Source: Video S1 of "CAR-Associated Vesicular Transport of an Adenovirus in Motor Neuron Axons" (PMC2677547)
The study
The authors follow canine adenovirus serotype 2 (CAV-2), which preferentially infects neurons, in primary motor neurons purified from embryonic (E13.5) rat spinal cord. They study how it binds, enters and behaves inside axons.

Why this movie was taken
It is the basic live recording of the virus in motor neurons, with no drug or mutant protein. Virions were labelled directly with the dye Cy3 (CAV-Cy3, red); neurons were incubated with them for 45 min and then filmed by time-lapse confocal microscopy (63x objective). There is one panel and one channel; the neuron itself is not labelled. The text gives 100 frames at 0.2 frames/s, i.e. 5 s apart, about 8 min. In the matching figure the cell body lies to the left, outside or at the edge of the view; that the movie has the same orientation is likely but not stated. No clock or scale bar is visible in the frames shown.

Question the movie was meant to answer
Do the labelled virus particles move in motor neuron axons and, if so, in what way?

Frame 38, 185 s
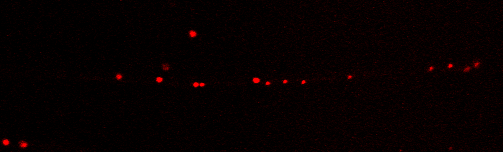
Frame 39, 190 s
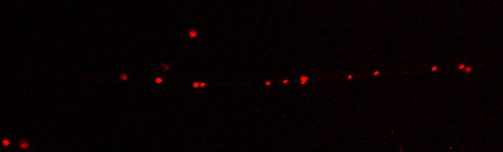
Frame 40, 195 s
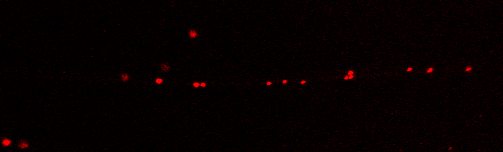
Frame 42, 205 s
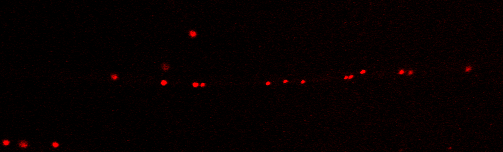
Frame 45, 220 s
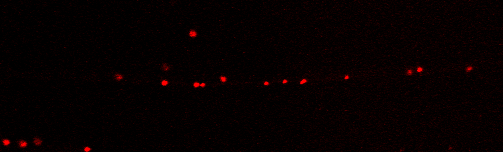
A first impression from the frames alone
A runner becomes a held virion and appears to change lane. Seen: this site is empty before the 170-185 s inward group arrives. After two of those virions meet the bright outward cargo at about 200-205 s, one stays there, dim and locally shuttling, until 495 s. Particle counts before and after the meeting match, so conversion is the simplest reading. As a runner it lay slightly to the runners' side of the held line. Once stopped it lies essentially on that line, and later runners (265, 280 s) pass it on the usual side. Inference: at least this held virion had been transported, so held virions need not all be surface-bound particles that never entered. Stopping may involve leaving a microtubule or docking on another structure. Being stopped during an encounter with opposing cargo is suggestive only.

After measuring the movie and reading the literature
A travelling virus parks inside the axon
In one film, a fluorescent adenovirus particle running along a nerve fibre stopped at a previously empty spot and jiggled there for the remaining five minutes, so at least one parked particle had been travelling beforehand.

What cannot be tested comes first. The movie has one dye and no marker for membrane, microtubules or endosomes. Whether the particle was inside, changed microtubule or docked is therefore inference.

The arrest itself is seen, once, in this movie. For 40 frames nothing stays near x=410; from frame 41 to the end a dim particle is there. Three inward runners, not two, and one bright outward cargo came together in frames 38-45. Two inward particles and the outward cargo went on and one stayed, so the count balances.

Which runner stopped is less secure. The outward cargo's constant speed makes it the bright particle that pauses at 401 and leaves outward; the last inward runner then stayed. Brightness favours the opposite assignment. Either way a runner became held.

The lane claim is half right. The mean haze shows a narrow lower ridge with held virions and a broad shoulder above it. The arrested particle went from 3.9 px above the ridge at frame 37 to 0.6 px at frame 40 and onto it at frame 41, beyond localisation error. But most of the shift preceded the stop, runner offsets form a continuum, the ridge has about 1 px of systematic error, and the particle rests 1-2 px above the static virions. It also lost about 44% of its light, so depth changed. Of four stops whose lateral position I judged, three ended near the ridge and one, at x~219, stayed about 4 px above the held spots. The outward cargo approached the ridge only after stopping.

The encounter remains open. Two of three inward runners stopped at or near the outward cargo, which itself stalled; the third passed it. The arrested particle slowed before visible contact, and three of five stops had no evident opposing runner.

Nor does the event explain the static virions, since this particle shuttles with 3.5 px axial SD against 0.6-1.5. It more resembles the particle at x~120, which arrived, shuttled for about three minutes and left, and the hold of 43 frames in Video S2 (1 of 1 other movie). A long pause is the best reading; this one was not seen to end.

The paper uses this movie in Fig. 2 and shows stopping, reversal and resumption. The kymograph crop appears to omit this site, and I found no lateral data; Fig. 3 was not opened. Pausing and crowding of axonal cargo are well documented. What is left as new is one unmarked arrest with a measured shift across the fibre.

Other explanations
1) Identity swap: O jumps 350->416 and becomes the held one, R3 becomes the bright particle at 401. For: brightness (5973 vs 6055) and R3's steps (-31, -29 px) match well, better than in the reader's version, where R3 loses 44% of its light. Against: O would need +66 px after steps of 47-50 and would lose half its light. About 0.2. A runner still becomes held, but its origin changes.
2) An unrelated particle enters focus as a runner leaves it. Against: conserved count, continuous approach, empty site before. About 0.07.
3) Offset from depth or ridge error only. For: focus changed and the ridge has about 1 px systematic error. Against: the shift is about 3 px or more, noise 0.43 px. About 0.1.
4) Meeting opposing cargo caused the arrest. For: 2 of 3 inward runners stopped at or near their meeting with O (R3; R1 arrived at 347 in f40 when O was at 350), and O itself stalled beside R3. Against: R2 passed O; a held virion also sits where R1 stopped; R3 slowed before visible contact; the other 3 of 5 stops (x~120, x~219, x~441) had no evident opposing runner. About 0.25, untested.
5) Bleaching, repeated frames or drift: excluded (no repeated frames; nearby held spots stay within about 1 px and similar brightness over f40-41).

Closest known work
Nearest: PMC2677547 (opened): same virus and movie; reports stopping, reversal and resumption of carriers. Left as new: one unmarked arrest at x~410 with measured lateral shift and dimming.
PMC9008462 (opened, passages): retrograde BDNF quantum dots in axons, with runs and pauses, stationary and back-and-forth classes; different cargo, lateral shift not found in passages read.
PMC6579510 (opened, passages): mitochondria in zebrafish axons pause more near a stationary mitochondrion; related to encounters, different cargo.
PMC6823667 (opened, passages): review of axonal crowding, stalled cargo, microtubule switching and possible transfer to cortical actin; covers the proposed mechanisms.
PMC10645962 (opened, passages): pauses, traffic jams and a head-on cargo collision in cells; not virus in axons.
PMC12937800 (opened, passages): pauses as motor-engaged states, in epithelial cells.
PMC7873188 (abstract only): pausing at microtubule ends in axons.
PMC4695265 (tried, not available): title in a reference list says cargoes slow when crossing stationary organelles.

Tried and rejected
Saturation-aware fits to settle identity by brightness: ambiguous and partly against the reader (the R3 flux before f41 matches the bright particle after). Fits of the merged pair at f43-44: poorly constrained, not used. Lateral analysis in Video S2: dropped because neurites cross and the ridge estimate jumps. Exchange at x~347 (f40-44), where a runner joins a held virion and one particle leaves: identity cannot be resolved. Encounter as the cause of arrest: not established; 2 of 3 inward runners stopped near O, 1 of 3 did not. Not possible with these data: microtubule or endosome markers, surface-dye quench.

